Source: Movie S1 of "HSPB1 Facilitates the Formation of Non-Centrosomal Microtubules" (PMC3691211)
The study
The authors compare cultured cells with different HSPB1 levels. They depolymerize the microtubules with the drug nocodazole, wash it out and examine how the network re-forms.

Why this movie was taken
It follows repolymerization live, to complement fixed-cell staining. CHO cells carry EB1-GFP, which marks growing microtubule plus ends (moving spots, "comets"). Top row: CHO HSPB1− (naive cells, low endogenous HSPB1). Bottom row: CHO HSPB1+ (stably overexpressing HSPB1-V5). Left and right show the same cell; the right copy adds coloured lines, manually drawn tracks of comets the authors judged to be of non-centrosomal origin. The meaning of individual colours is not stated. Cells had 6 h of nocodazole and were washed while imaged on a spinning disk confocal at 37°C. Each frame is a maximum projection of a whole-cell z-stack, one every 5 s, in inverted grey (dark = more EB1-GFP). The file has 15 frames, with no printed clock or scale bar.

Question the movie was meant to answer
Where and when does EB1-GFP signal appear around drug washout, and does this differ between cells with low and high HSPB1?

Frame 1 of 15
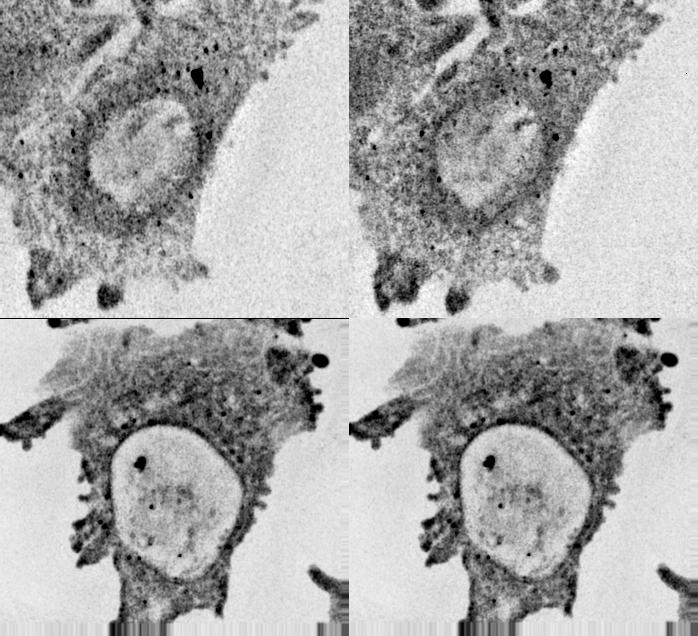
Microtubules in these CHO cells are dynamic tubulin polymers, usually nucleated by γ-tubulin complexes at the centrosome, though Golgi membranes and other cytoplasmic sites can also seed them. EB1 recognises the GTP-like tubulin cap at a growing plus end, so EB1-GFP forms a comet only while that end is polymerizing. Nocodazole binds tubulin and blocks assembly; washing it out frees the dimers, and the first comets should reveal which sites nucleate. The experiment asks whether abundant HSPB1, a small chaperone, changes where or when that happens.

Both cells now look depolymerized. EB1-GFP is spread as a grainy soluble pool through the cytoplasm, sparse over the nucleus, with no comet-shaped streaks or radial array, and no tracks are drawn yet. Each cell keeps one large, intense focus: beside the nucleus in the HSPB1− cell and overlying it in the HSPB1+ cell, where the projection could place a centrosome above or below the nucleus. These are probably centrosomes, where EB1 is known to persist without long microtubules. The smaller scattered puncta could be drug-resistant microtubule stubs, EB1 aggregates or vesicles; one frame cannot distinguish these from growing ends. Dark protrusions at the edges probably reflect thicker cytoplasm summed in projection.

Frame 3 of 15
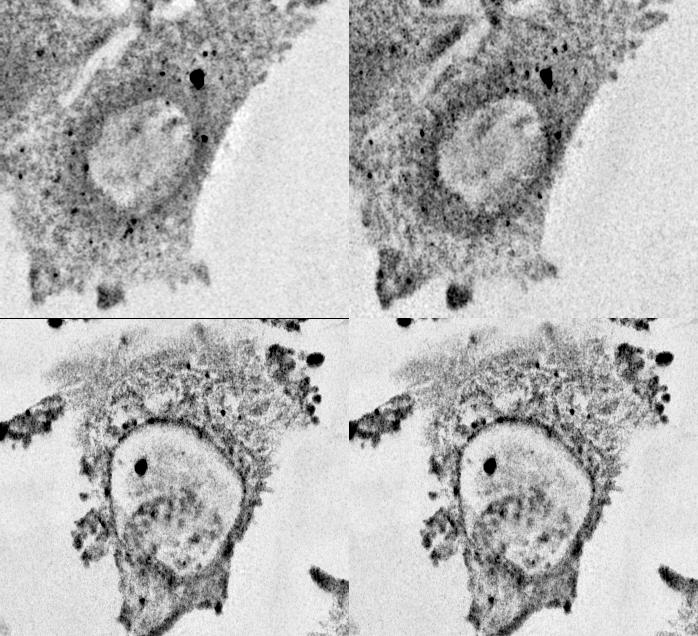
Microtubule growth has not recognizably restarted in either cell: EB1-GFP still forms no comet streaks or radial aster, and no tracks are drawn. The presumed centrosome stays the strongest EB1 site in both, becoming slightly fuller and rounder. That could be the first EB1 loading onto short new plus ends there, but a change of focus would look the same.

In the HSPB1− cell, a small cluster of puncta appears below the nucleus, away from the centrosome. It may be an early cytoplasmic nucleation site, though only later movement could show that. It is absent from the right-hand copy, so the two copies seem out of step and should not be compared for timing.

The HSPB1+ cell changes more: its cytoplasm turns from even to mesh-like with pale gaps, its thin lamella fades, and mottling strengthens over the nucleus. Medium exchange probably shifted the cell or focal planes, so I would not read this as polymerization or an HSPB1 effect.

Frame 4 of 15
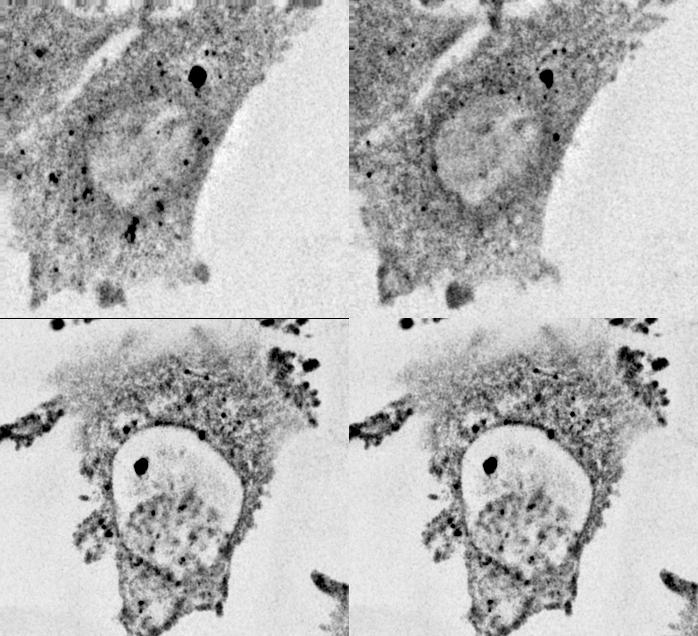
EB1 is now probably loading onto the first new microtubule ends in both cells, at the centrosome as well as in the cytoplasm. In the HSPB1− cell, the centrosomal focus grows by about a quarter in 5 s without sending out arms, as expected if short plus ends are crowding there. The cluster below the nucleus persists and becomes several times larger, strengthening the earlier guess that it is a cytoplasmic nucleation site. Smaller foci appear at the nuclear rim on either side of it and farther out in the cytoplasm. The right-hand copy still lacks the cluster, consistent with its lag.

In the HSPB1+ cell, sharper puncta appear in the cytoplasm above the nucleus, at its rim and over it. Its centrosomal focus gains only about a tenth in this step, but is already about half as large again as at the start. Near the upper lamella, two puncta already present in the last frame are now joined by a thin line, possibly a short microtubule, although chance alignment is possible.

Neither cell has a radial aster or drawn tracks. Refocusing could sharpen existing puncta, so directed movement is still needed to prove growth, and no HSPB1 difference is clear.

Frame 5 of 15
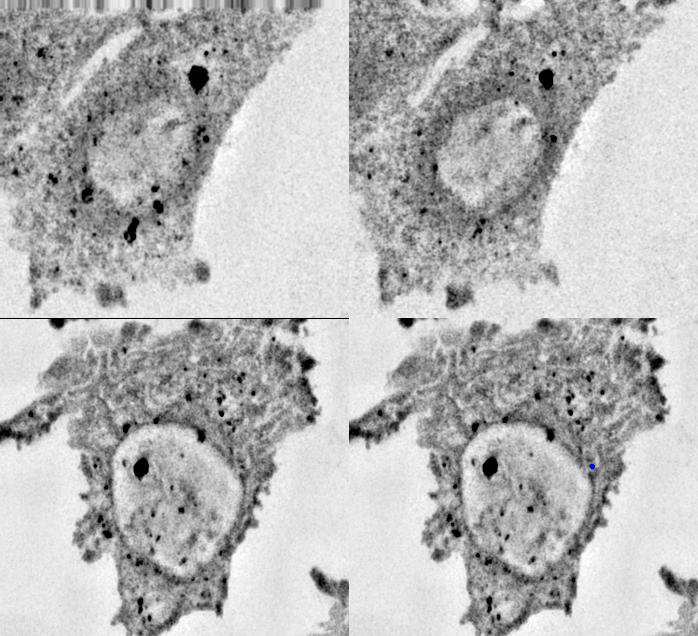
Both centrosomes are loading EB1: each focus expands by about a third in 5 s, and the HSPB1+ one now covers about twice its starting area. Short new plus ends packed around the centrosome would do this before any aster can be resolved.

The HSPB1+ cell may also be starting a microtubule in the cytoplasm: the authors place their first track mark beside the nuclear rim, across the nucleus from the centrosome. The unmarked copy shows no strong comet there, and one point cannot show growth, so this rests on their judgement for now. EB1 puncta are also more numerous and sharper between the nucleus and upper lamella, and compact foci sit at the nuclear rim. However, the lamella and fine pale strips (probably organelles excluding soluble EB1) sharpen at the same time, so refocusing could account for part of the gain. The line I suggested was a short microtubule is gone, which weakens that reading.

In the HSPB1− cell, the cluster below the nucleus stays in place, while the foci at the rim on either side roughly double in area, so cytoplasmic seeding is not limited to one spot. The cluster now appears in the right copy too, confirming a lag of two frames. No HSPB1 difference in timing can be drawn yet.

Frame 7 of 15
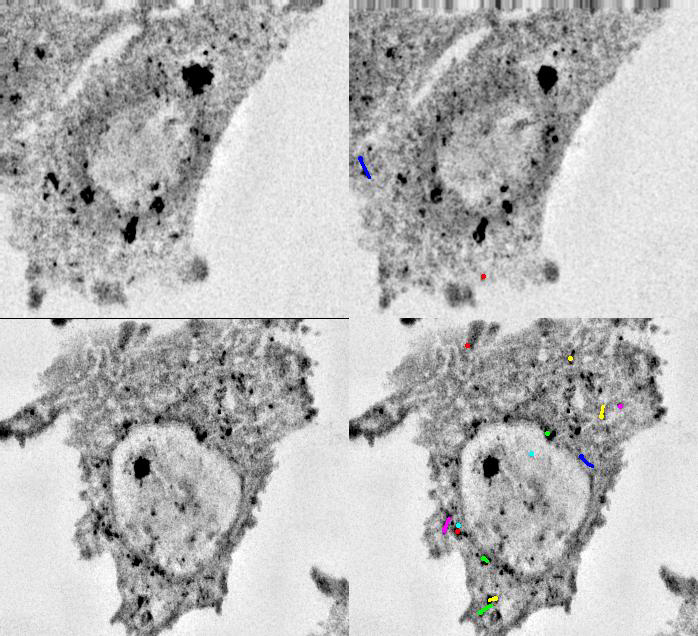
Microtubules are now growing again in both cells. In the HSPB1+ cell, the first marked comet has moved about a tenth of the nuclear width along the rim in 10 s, mostly in the last 5 s, which supports the authors' call. About a dozen non-centrosomal comets are now marked in the cytoplasm, at the rim and over the nucleus, and several have short paths in different directions. Some share a source: two marks that begin almost together in the process below the nucleus draw apart, and a compact EB1 focus left of the nucleus breaks into puncta where three comets are marked. Washout has probably raised free tubulin enough for scattered seeds or surviving stubs to elongate. The lamella blurs again, so refocusing may contribute to the streaky shapes above the nucleus.

In the HSPB1− cell, the centrosome swells by more than half and turns jagged, probably as short plus ends crowd outward in a nascent aster. A punctum left of the nucleus becomes a forked streak, suggesting local outgrowth too. The HSPB1+ centrosome enlarges less and gains only a faint fringe.

Only two tracks are marked in the HSPB1− cell, but its annotated copy lags by about 10 s, so the difference in number remains provisional.

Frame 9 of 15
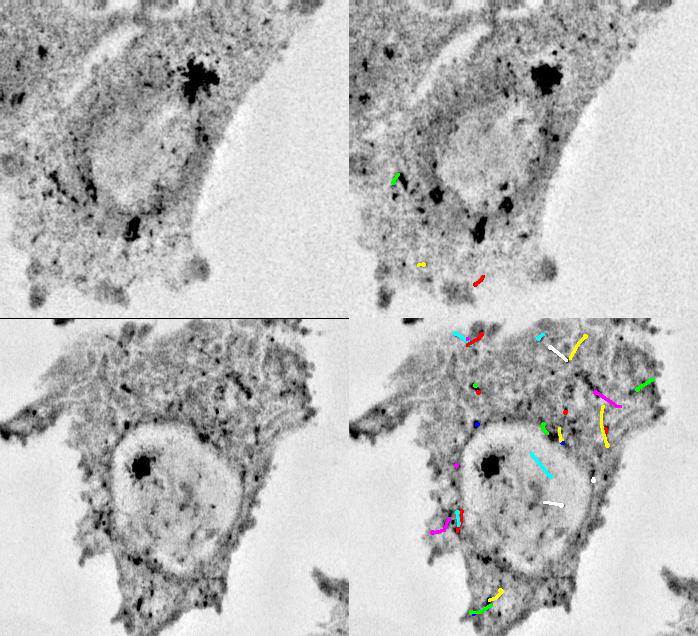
Both centrosomes are now nucleating microtubules, while scattered growth continues in the cytoplasm. In the HSPB1− cell, the centrosome opens into a spiky aster with small EB1 puncta beyond it, as expected if plus ends grow outward. Clusters left and lower right of the nucleus break into streaks and dots, so they were probably local nucleation sites rather than inert aggregates. The cluster below the nucleus stays compact.

The HSPB1+ centrosome gains a bristly fringe, then separate puncta around it, making an aster with less than half the EB1 area of the HSPB1− one. About twenty-five non-centrosomal comets are now marked there, some starting at a compact focus on the nuclear rim. One over the nucleus covers roughly a quarter of the nuclear width in 10 s, a plausible polymerization speed. Several earlier tracks have vanished, including the first, perhaps through pausing, catastrophe or lost focus; growth runs averaging about 17 s are normal in 3T3 fibroblasts [PMC6698575].

The HSPB1− annotated copy shows three tracks now, against about a dozen in the HSPB1+ cell 10 s ago, so lag alone does not explain the difference. Cell variation, washout timing and manual selection still could.

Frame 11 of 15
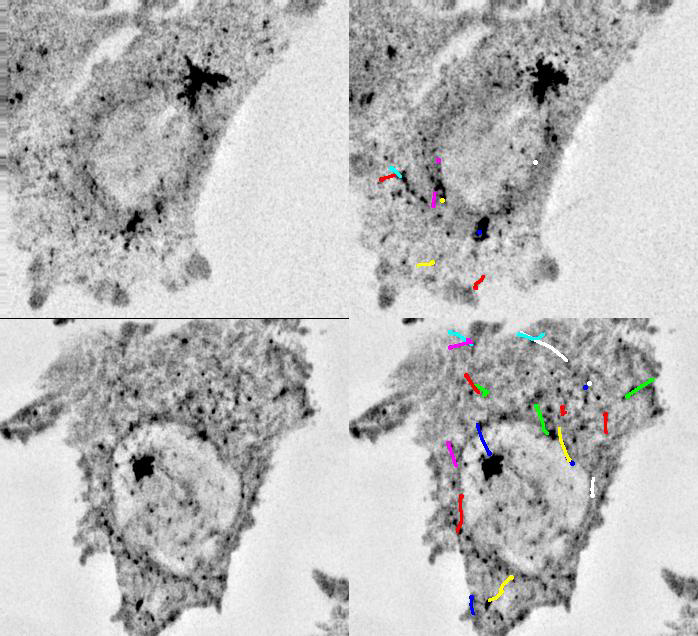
Microtubules are now elongating away from their nucleation sites in both cells. In the HSPB1− cell, the centrosomal aster extends longer arms, while the EB1 clusters left of the nucleus disperse into scattered puncta. The compact cluster below it shrinks and turns ragged, with puncta nearby, so it too was probably a nucleation site whose plus ends are now growing away. Two marked comets diverge from the left cluster, as expected for microtubules seeded together.

In the HSPB1+ cell, the streaky clusters above the nucleus likewise resolve into separate puncta, and the centrosome stays a smaller, jagged aster. One comet crosses from the nuclear rim toward the centrosome, covering about a quarter of the nuclear width in 10 s. That inward growth argues against an origin at this centrosome.

Marked tracks rise to about nine in the HSPB1− cell and slip to about twenty in the HSPB1+ cell. Because the HSPB1− annotated copy lags by 10 s, its nine may belong with the roughly twenty-five of the last note rather than with today's twenty. The HSPB1+ excess therefore remains either way, at two- to threefold, though crowded clusters may hide individual comets.

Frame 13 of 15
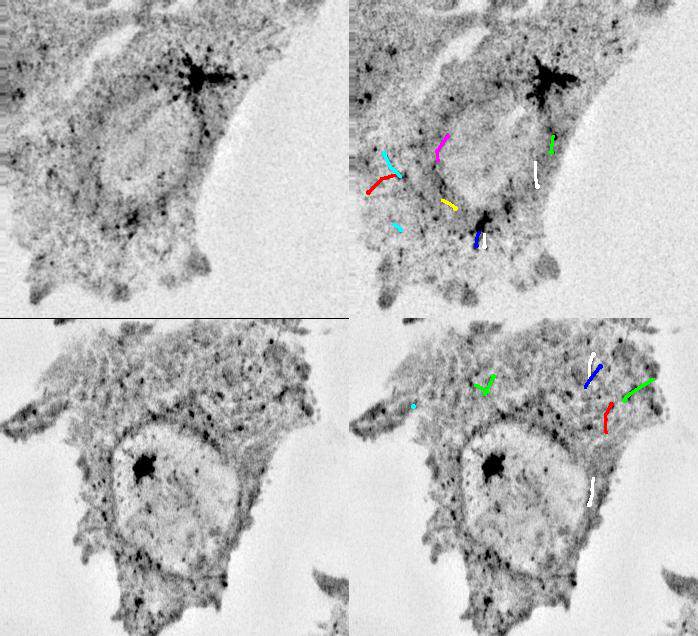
Compact seeding is giving way to outward elongation, most clearly in the HSPB1− cell. Its centrosomal core shrinks while arms and separate puncta spread around it, as expected when plus ends that started together grow apart. The cluster below the nucleus breaks up similarly: two marked comets leave it side by side toward the cell edge, the best evidence yet that it was a nucleation site. The pair from the left cluster keeps diverging.

In the HSPB1+ cell, two comets that appeared almost together near the upper right lamella advance on slightly diverging paths, suggesting a shared seed site. One other track bends sharply back, which could mean a deflected microtubule or two comets linked across 5 s gaps. The centrosome stays compact, without long arms.

Marked tracks fall to about seven there, against about nine in the HSPB1− cell. However, EB1 puncta did not thin out in step: they were at their sharpest and densest one frame ago and many remain around the nucleus. The fall therefore says more about which comets were followed this late than about growth stopping. Allowing for the 10 s lag, the HSPB1− nine should be set against about twenty, so these counts do not show that the excess has gone.

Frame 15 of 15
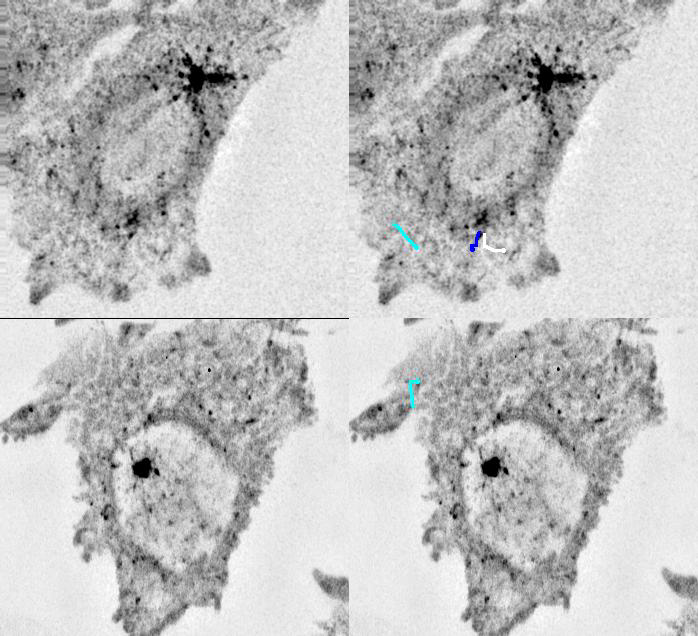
The HSPB1− cell offers no new growth beyond the last note: its unmarked copy is static, and the annotated copy replays the aster's spreading up to the same point. The replay does add tracks. The two comets from the cluster below the nucleus now part: one turns sharply sideways, well short of the cell edge, while the other takes only short steps. That abrupt turn could again be a deflected microtubule or two comets linked across 5 s. A third advances steadily through the peripheral cytoplasm.

The HSPB1+ cell loses about half its sharp cytoplasmic EB1 puncta within one 5 s step, and its centrosomal focus shrinks by about a quarter in the same step. Blurring throughout the cell makes focus loss the likeliest cause, although pausing or catastrophe may contribute. The centrosome stays compact but shows a thin projection and a nearby punctum, perhaps new outgrowth. The rim comet grows on for 5 s, then its track disappears; one track remains at the lamella.

The final drop to one HSPB1+ and three HSPB1− tracks may also reflect comets too late to follow. The movie supports non-centrosomal growth in both cells, marked more abundantly with high HSPB1, but cannot establish cause from one cell each.

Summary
After 6 h in nocodazole, both cells begin with EB1 mostly soluble and one strong focus, probably the centrosome (0 s). As tubulin is freed, polymers can elongate from nucleation sites, and EB1 marks the growing ends. Both centrosomes accumulate EB1 before any aster is visible, the HSPB1+ one doubling in area by 20 s. EB1 clusters strengthen in the HSPB1− cytoplasm by 10–15 s in the unmarked copy, which runs two frames (10 s) ahead of the annotated one. The first HSPB1+ comet is marked at 20 s, and both cells grow microtubules by 30 s.

The HSPB1− centrosome swells, then opens into an aster by 40 s and extends arms by 50 s. Its cytoplasmic clusters break into puncta, some of which move apart. The HSPB1+ cell grows many scattered microtubules, at the nuclear rim and toward the lamella, with about twenty-five tracks marked at 40 s, and a smaller aster. The HSPB1− aster has spread by 60 s, when its unmarked copy freezes. The HSPB1+ cytoplasm loses sharp puncta abruptly at 65 s, probably largely through defocus. Times count from the first frame; the washout moment is unmarked.

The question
Partly answered. Growth appears at the centrosome and at scattered cytoplasmic sites in both cells, so non-centrosomal growth does not require high HSPB1. The HSPB1+ cell has more marked comets: about a dozen against two in frame 7, twenty-five against three in frame 9, and twenty against nine in frame 11. If the unmarked HSPB1− copy is the one in step, its annotated counts belong 10 s earlier, giving about twelve against three, twenty-five against nine and twenty against nine. The excess survives either alignment. By frame 13 the HSPB1+ count falls to seven, but EB1 puncta remain plentiful, so this mostly reflects which comets were followed.

An earlier onset is not established: HSPB1− clusters appear by frames 3–5, and washout may not be aligned between cells. One cell each, manual tracking and focus changes prevent attributing the difference to HSPB1.

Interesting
1. Both cells have compact cytoplasmic foci from which more than one comet leaves: a few large ones in the HSPB1− cell (frames 4–13), smaller ones at the nuclear rim and lower process in the HSPB1+ cell (frames 6–10). I am fairly confident that they seed growth, but not of their identity. Golgi stacks hold nucleation hot spots during nocodazole washout in other cells [PMC4639703], yet cytoplasmic asters in washed-out 3T3 cells lie near the margin and are not Golgi-associated [PMC6698575]. Co-imaging Golgi, γ-tubulin and CAMSAP2 markers would test this.

2. The HSPB1+ centrosome keeps less than half the EB1 area of the HSPB1− one at 40–50 s, while scattered growth is abundant. It also started smaller, and each grew roughly fourfold in the unmarked copies, so the smaller aster may be no more than cell variation. Competition is conceivable: freeing nucleators from the centrosome promotes Golgi nucleation elsewhere [PMC4639703]. Confidence is low. Count comets leaving γ-tubulin-marked centrosomes in many cells, with HSPB1 knockdown and rescue.

3. EB1 stays concentrated at the presumed centrosome before any comets appear (frames 1–4). It could be anchored there or bound to drug-resistant stubs. In nocodazole-treated MDCK cells, centrosomal EB1 depends on the scaffold AKAP350 [PMC5668257], which makes anchoring plausible. Combine cold with nocodazole to remove stubs, co-stain tubulin and γ-tubulin, and measure EB1 recovery after photobleaching.

